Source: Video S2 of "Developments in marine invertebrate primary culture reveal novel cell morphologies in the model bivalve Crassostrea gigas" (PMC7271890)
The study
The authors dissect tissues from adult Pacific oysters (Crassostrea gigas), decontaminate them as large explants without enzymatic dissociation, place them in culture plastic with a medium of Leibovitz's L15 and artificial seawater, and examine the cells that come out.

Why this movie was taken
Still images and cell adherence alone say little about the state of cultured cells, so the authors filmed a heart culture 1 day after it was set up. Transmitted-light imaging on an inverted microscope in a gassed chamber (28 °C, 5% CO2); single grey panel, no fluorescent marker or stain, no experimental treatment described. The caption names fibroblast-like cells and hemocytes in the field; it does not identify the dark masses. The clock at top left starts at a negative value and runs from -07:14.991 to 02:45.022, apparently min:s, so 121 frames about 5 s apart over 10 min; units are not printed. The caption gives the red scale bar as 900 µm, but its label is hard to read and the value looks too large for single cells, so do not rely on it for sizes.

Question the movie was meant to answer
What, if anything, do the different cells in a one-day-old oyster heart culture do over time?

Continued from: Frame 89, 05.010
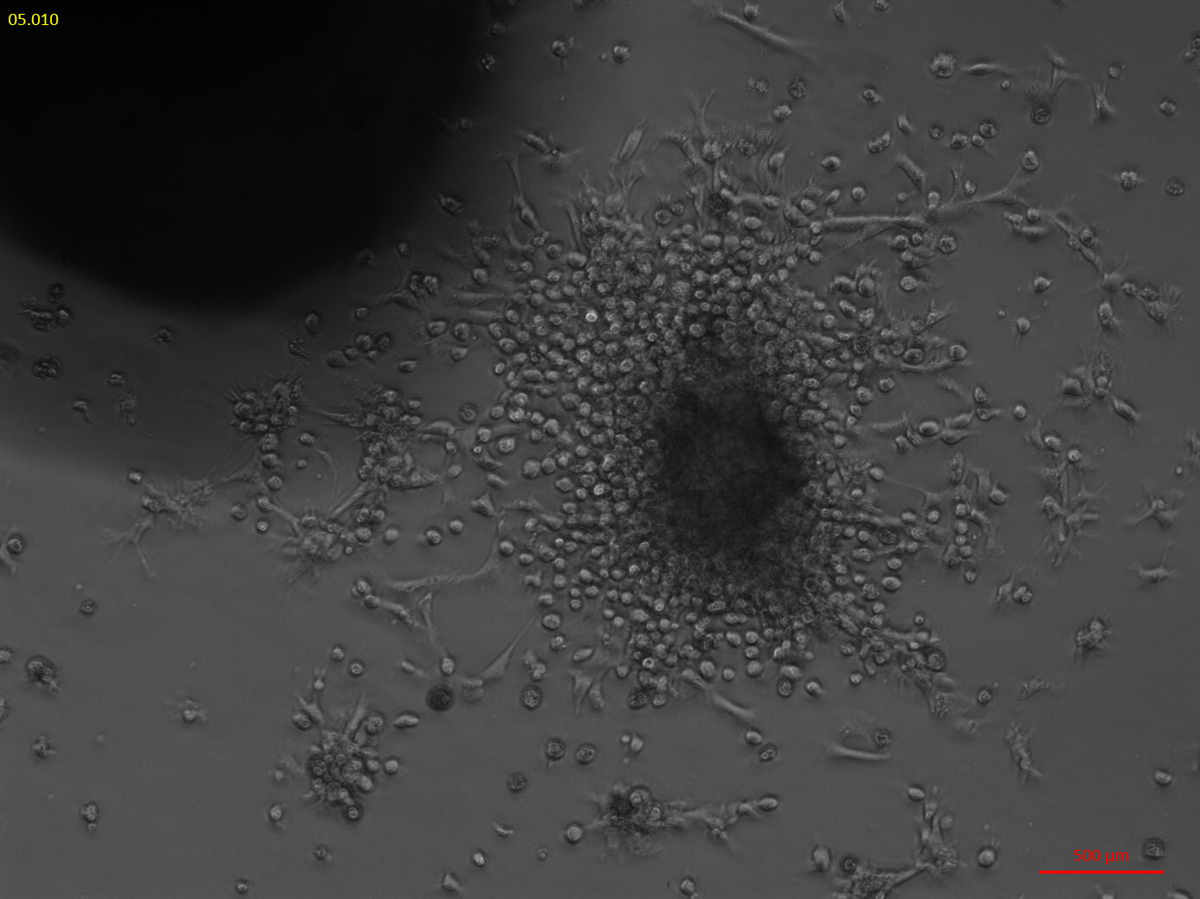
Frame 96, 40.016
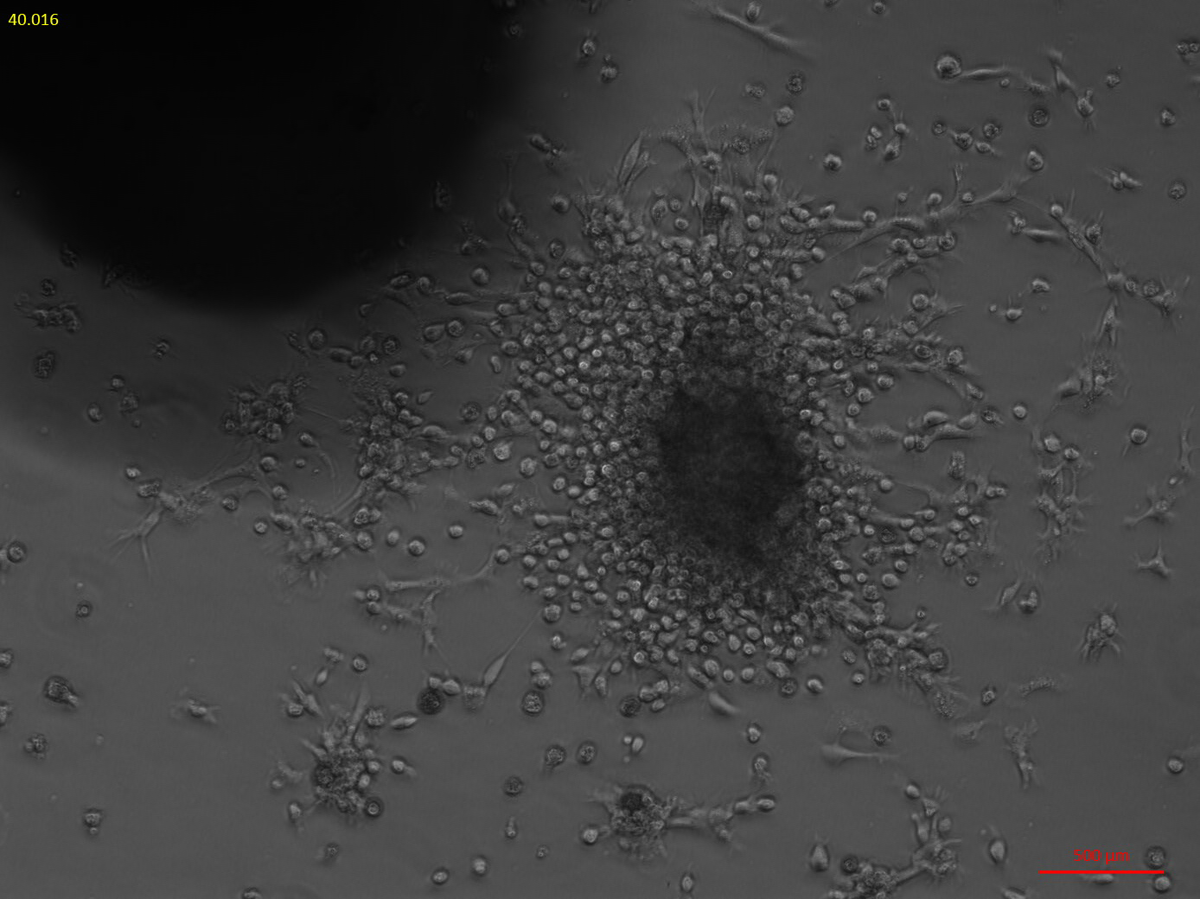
The explant makes its usual excursion but holds it longer. Its lower edge dips further at once, stays fully displaced from about 10 to 20 s on the clock, and withdraws by 25 s, uncovering rounded cells. Its crowd-facing side recovers only partly at first, the piece dips briefly again at about 30 s, and only near the end does that side advance fully. Such a long hold and stepwise recovery break the run of one-step returns, so the excursions vary in duration. Variable hold times fit muscle whose contractions differ in duration better than an undersampled, strictly regular beat, but an irregular push on a tethered piece would also do this.

Adherent cells reverse direction locally. A small rounded group between explant and crowd elongates into a row with thin processes, so its contraction was temporary. The branched strand below the network pulls in its lower branch, and a nearby broad cell narrows to a spindle trailing a thread, as actomyosin tension and adhesion release would produce. The satellite cluster compacts but keeps its arm and chain. The core shows no clear growth.

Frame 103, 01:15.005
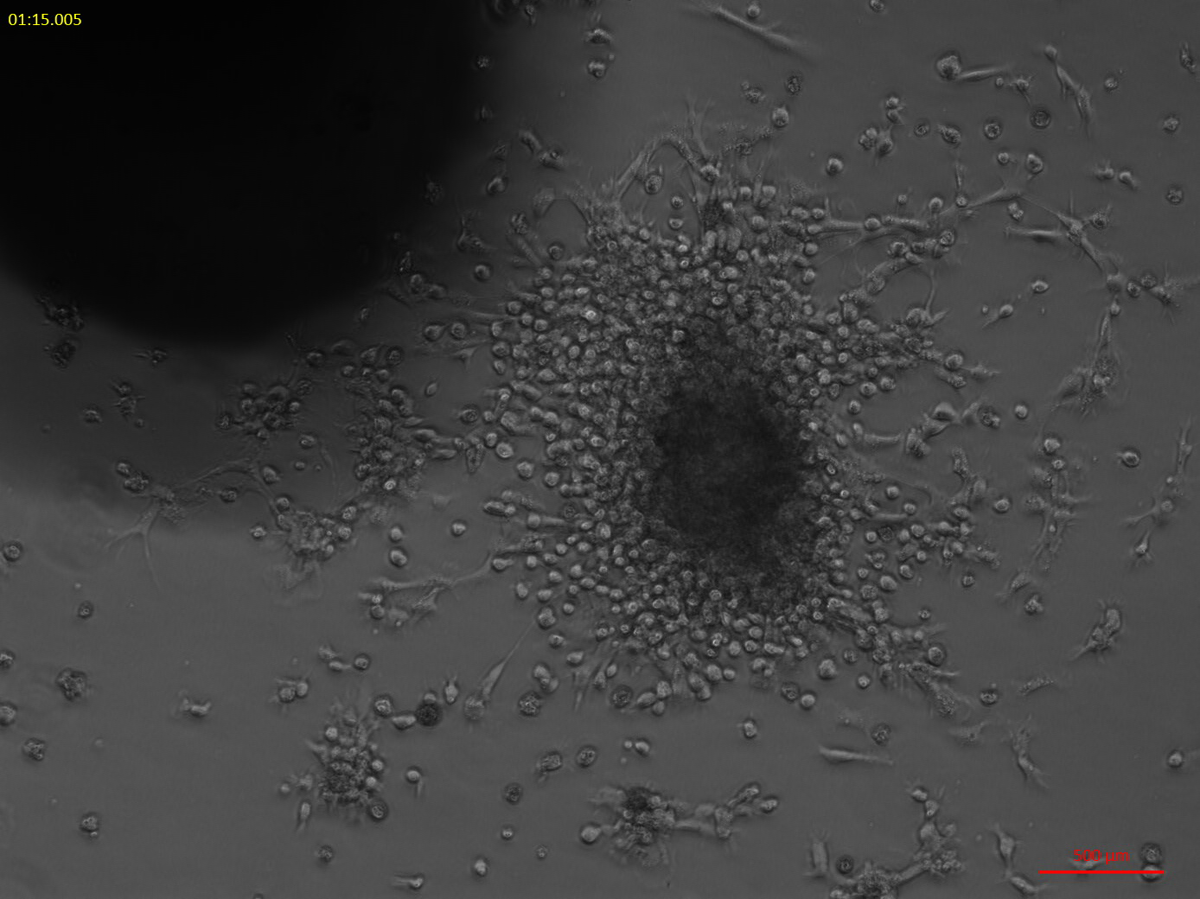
The explant first creeps, then swings. Over about 25 s its crowd-facing side slowly withdraws by roughly two cell diameters and its lower edge lowers about one, a gradual move along the same path as its swings. In the last frame step the lower edge then dips sharply toward the network while the crowd-facing side hardly moves further. This onset comes roughly 70 s after the last. The lengthening lies mostly in the previous excursion's longer hold, because the interval since its lower edge returned, about 45 to 50 s, resembles earlier rests. A pacemaker that recovers after each contraction would behave this way, and a slow build of tone before a twitch could explain the creep. A strictly timed external push fits less well, but an irregular one remains possible.

Adherent cells remodel during the rest. The cluster farther from the crowd, below the network, draws in its outstretched processes and packs into a rounded group, leaving a few cells outside, and the network's own lower cluster also packs, trailing a thin fan. Actomyosin pulling would produce both. Above the crowd, a spindle cell arches toward the star-shaped group, while a distant strand separates from its spindle partner. The satellite cluster keeps its arm, and the core shows no clear growth.

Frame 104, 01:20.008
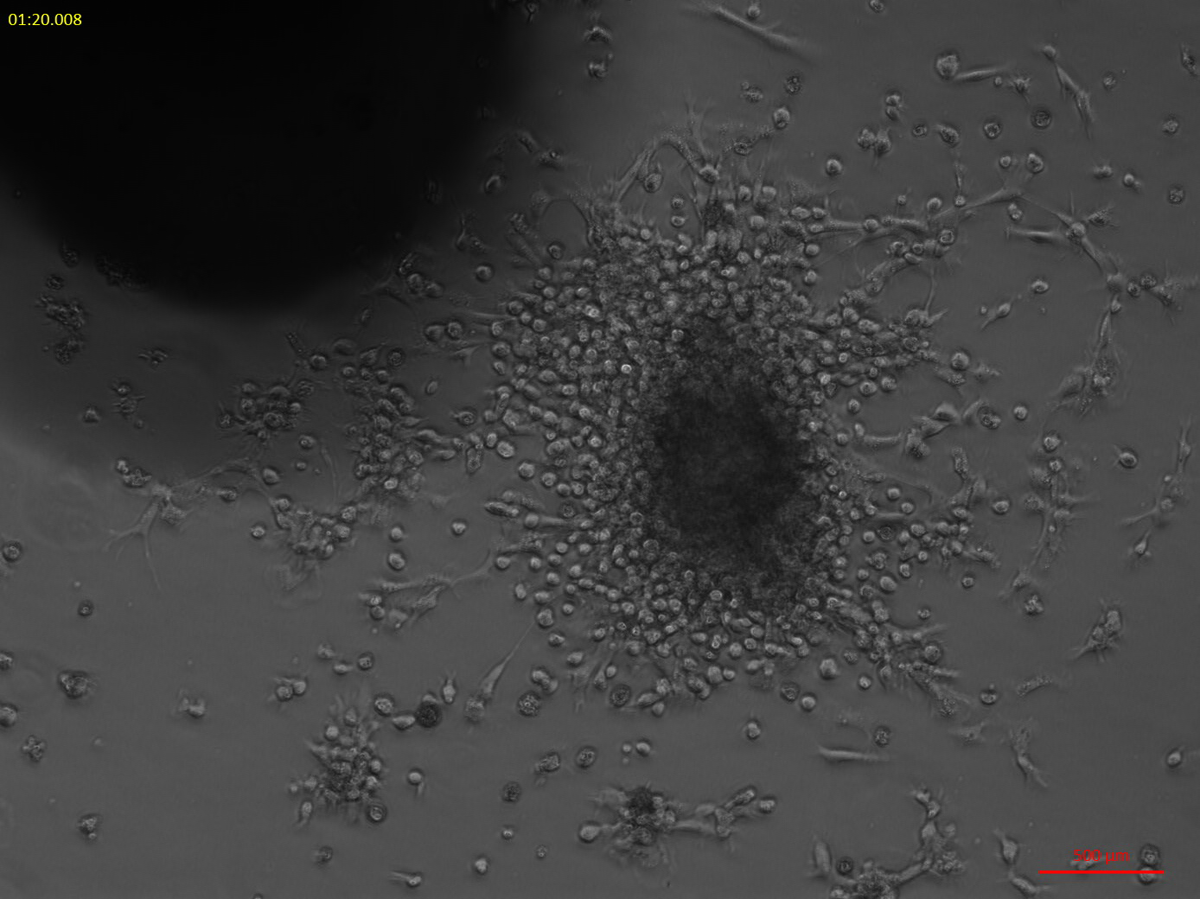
The explant relaxes back to its resting posture within one frame step (about 5 s by the clock), so the long hold of the previous cycle was not the start of a lasting change. Its lower edge and paler fringe withdraw to uncover granular clusters, while its crowd-facing side advances over nearby cells, so it again tilts or shifts as a whole. This return comes about 55 s after the lower edge last withdrew, even though the previous onset-to-onset gap was longer. Over the last six cycles, the gap from each return to the next sharp swing has stayed at about 45 to 50 s, while the excursions themselves lasted from about 5 to 20 s. The tissue therefore seems to recover for a fairly constant time after each return, as heart muscle between contractions might, although an external push remains possible.

The branched strand and network clusters below the explant keep their positions, so their adhesions are not dragged along. Loosely held cells and clumps move no more than they do at rest, so no flow pulse is evident near the plastic. The crowd, core and satellite cluster show no clear remodelling.

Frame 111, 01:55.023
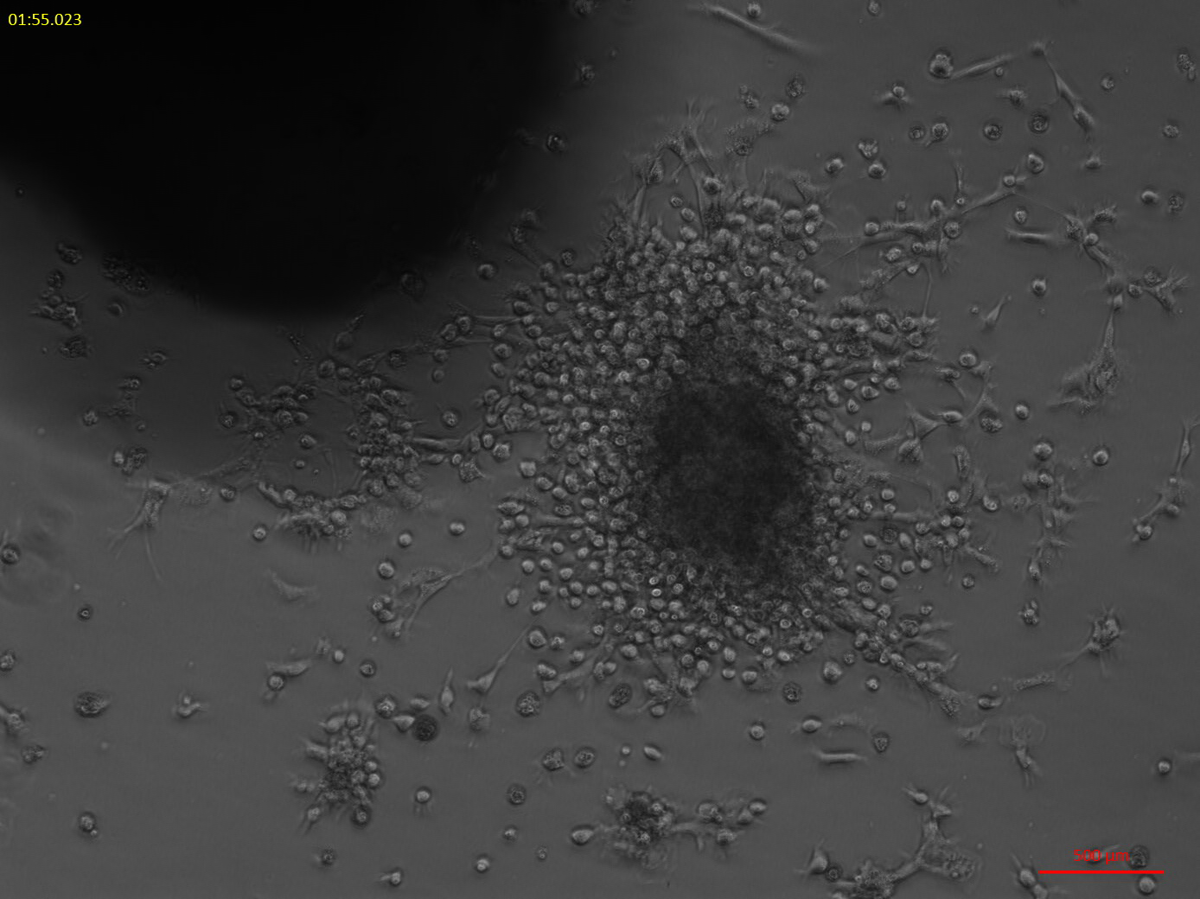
The explant makes no return swing in these 35 s by the clock, but it moves steadily toward the crowd. Its crowd-facing side advances over cells it had left uncovered, mostly in the first 10 s and again in the last frame step, by nearly three cell diameters in all, as far as a typical swing. Meanwhile its lower margin farthest from the crowd draws back from granular clumps. That is opposite to the large excursions and is not undone, so the piece is being displaced or turned as a whole. Residual relaxation, settling, a slipping tether or pulling by cells between it and the crowd could cause it.

Adherent cells remodel too. The network's lower cluster opens from a rounded group into an arc against the column of cells beside it, so its earlier tightening was reversible, and the thin fan below it breaks away as a separate flat fragment. On the far side of the crowd, one spindle cell bridges to its neighbour while the longer strand nearby breaks. Actin-driven protrusion with tension-driven release elsewhere would keep connections turning over this way. The satellite cluster keeps its arm, and the core shows no clear growth.

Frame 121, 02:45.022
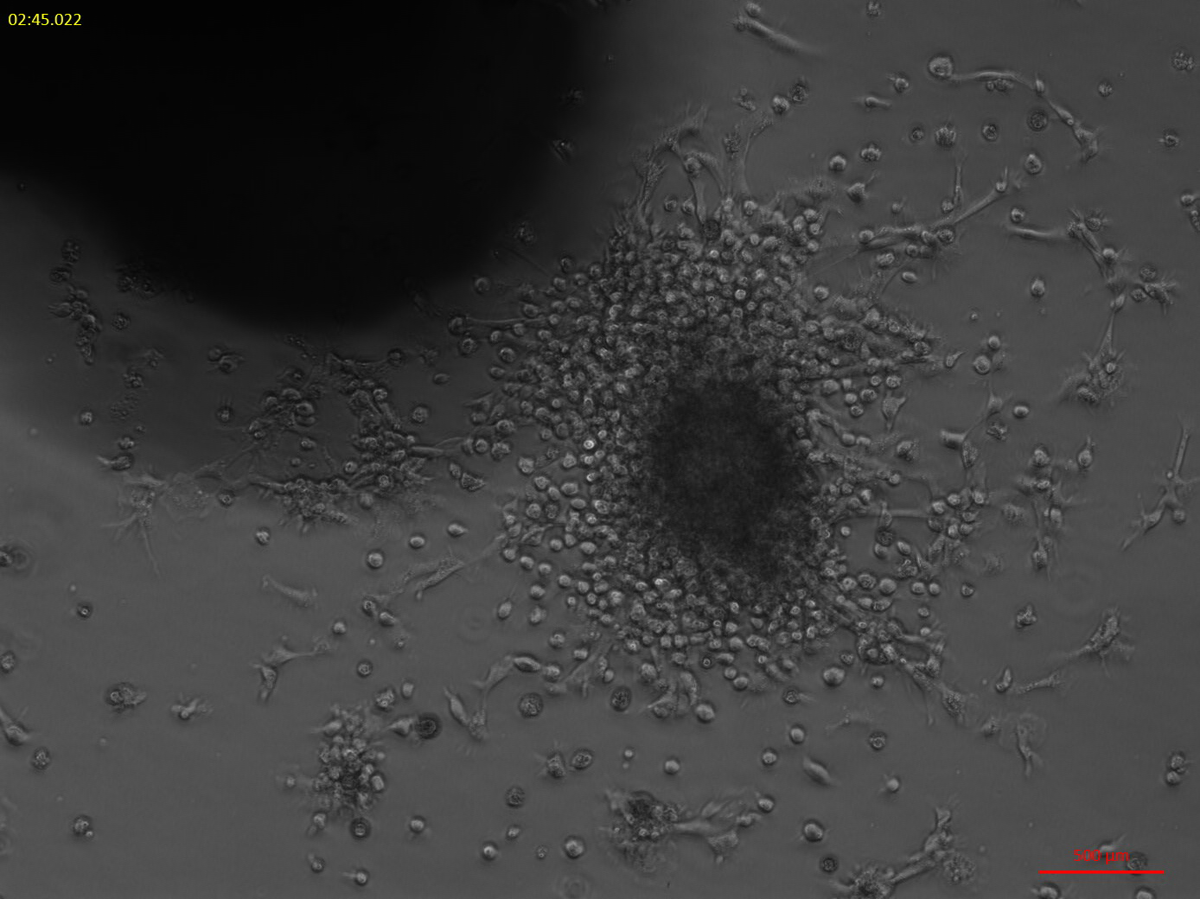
The explant shows no large swing here, although its earlier spacing predicted one between about 2:05 and 2:10. Its crowd-facing side, and its lower edge nearest the crowd, keep creeping forward by more than a cell diameter, while the lower edge farther away makes one small dip near 2:35 and ends where it began. The resting position, which has shifted toward the crowd through much of the movie, is therefore still drifting, perhaps as the piece settles, its tether slackens or cells pull on it. The missed swing weakens the suggestion of a constant recovery time, though an excursion shorter than 5 s could fall between frames. Contraction and passive motion remain unresolved.

Adherent cells keep remodelling. On the far side of the crowd, the newly joined spindle cells become one smooth arc, as a link under tension would. Below the crowd, a spindle cell bows into an arch, while the satellite cluster's beaded arm flattens into a spread fan as some rounded cells move in along it, probably through actin-driven protrusion. Beneath the explant, the network's arc and column merge into one dense band. The flat fragment it shed narrows to a thin spindle, while the branched strand below keeps its two limbs. After ten minutes by the clock, one-day cells still move, spread and reconnect, while the core shows no clear growth.

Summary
One-day oyster heart cells form a restless, adherent community. Rounded cells, probably mostly hemocytes, jostle around a dense core, usually by less than a cell diameter per minute, while those outside crawl farther. Spindle-shaped and branched cells extend, shorten, join and separate. Actin-driven protrusion, actomyosin pulling and adhesion turnover probably drive this. At -07:14.991 the network is already spread. The satellite cluster below the crowd loses its column about -04:55, sends out new arms by -03:34.986, sheds cells by -02:34.997, joins a short chain by -44.995, recruits another cell by 05.010, and ends with a spread fan at 02:45.022. The long arm on the crowd's lower side thins, then breaks after -01:34.987. Other clusters tighten and reopen, yet the core shows no clear growth.

The larger mass, probably an explant, swings and returns repeatedly. From about -06:20 to -45 s, seven large swings begin 55–60 s apart; two later ones, at about 0:00 and 01:15, are less regular, and none follows. Its resting position meanwhile drifts toward the crowd, most after 01:20. Contraction or passive motion could explain this. All these intervals assume a min:s clock.

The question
The movie answers partly. The cells are active: rounded cells move and rearrange, while fibroblast-like cells change shape and turn over their connections. Comparing -07:14.991, -04:19.988, -01:39.986, 05.010 and 02:45.022 shows this clearly. Clustering goes both ways: a group opens by 40.016, and the network's lower cluster packs by 01:15.005, then opens by 01:55.023. The movie does not show growth of the core or any clear division. Nor does it establish mechanisms, beating or cell identities: in flat-oyster cultures, spread hyalinocyte-like hemocytes also look fibroblast-like (PMC13578407). The swings (for example -01:39.986 to -01:34.987) are undersampled. Uncertain clock units and scale bar also prevent reliable rates.

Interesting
1. The explant's repeated excursions could be slow pacing by surviving heart muscle. Cultured flat-oyster hearts can beat only about twice a minute before a medium change (PMC13578407), and here the gap from each return to the next sharp swing stays near 45–50 s over six cycles. Loose cells nearby show no flow pulse. Confidence is low: aliasing, chamber disturbance and rocking remain possible, and if the clock runs in longer units, a heartbeat becomes unlikely. Verify the timestamps, film at high frame rate with calcium imaging, add beads to track flow, and compare with killed explants and contraction blockers.

2. Links break under apparent tension, and clusters then spread again, so the culture may behave as a self-repairing contractile network. Confidence is high for remodelling, low for tension. Cut links with a laser and measure recoil, then inhibit myosin or actin; label actin and adhesions.

3. The core keeps its size, within a few per cent, while surrounding cells rearrange. It could be a tissue fragment or an aggregate with balanced joining and leaving. Confidence is moderate for the stable outline, low for the cause. Track labelled cells into and out of it, then use viability dyes, confocal sections, and hemocyte and muscle markers.

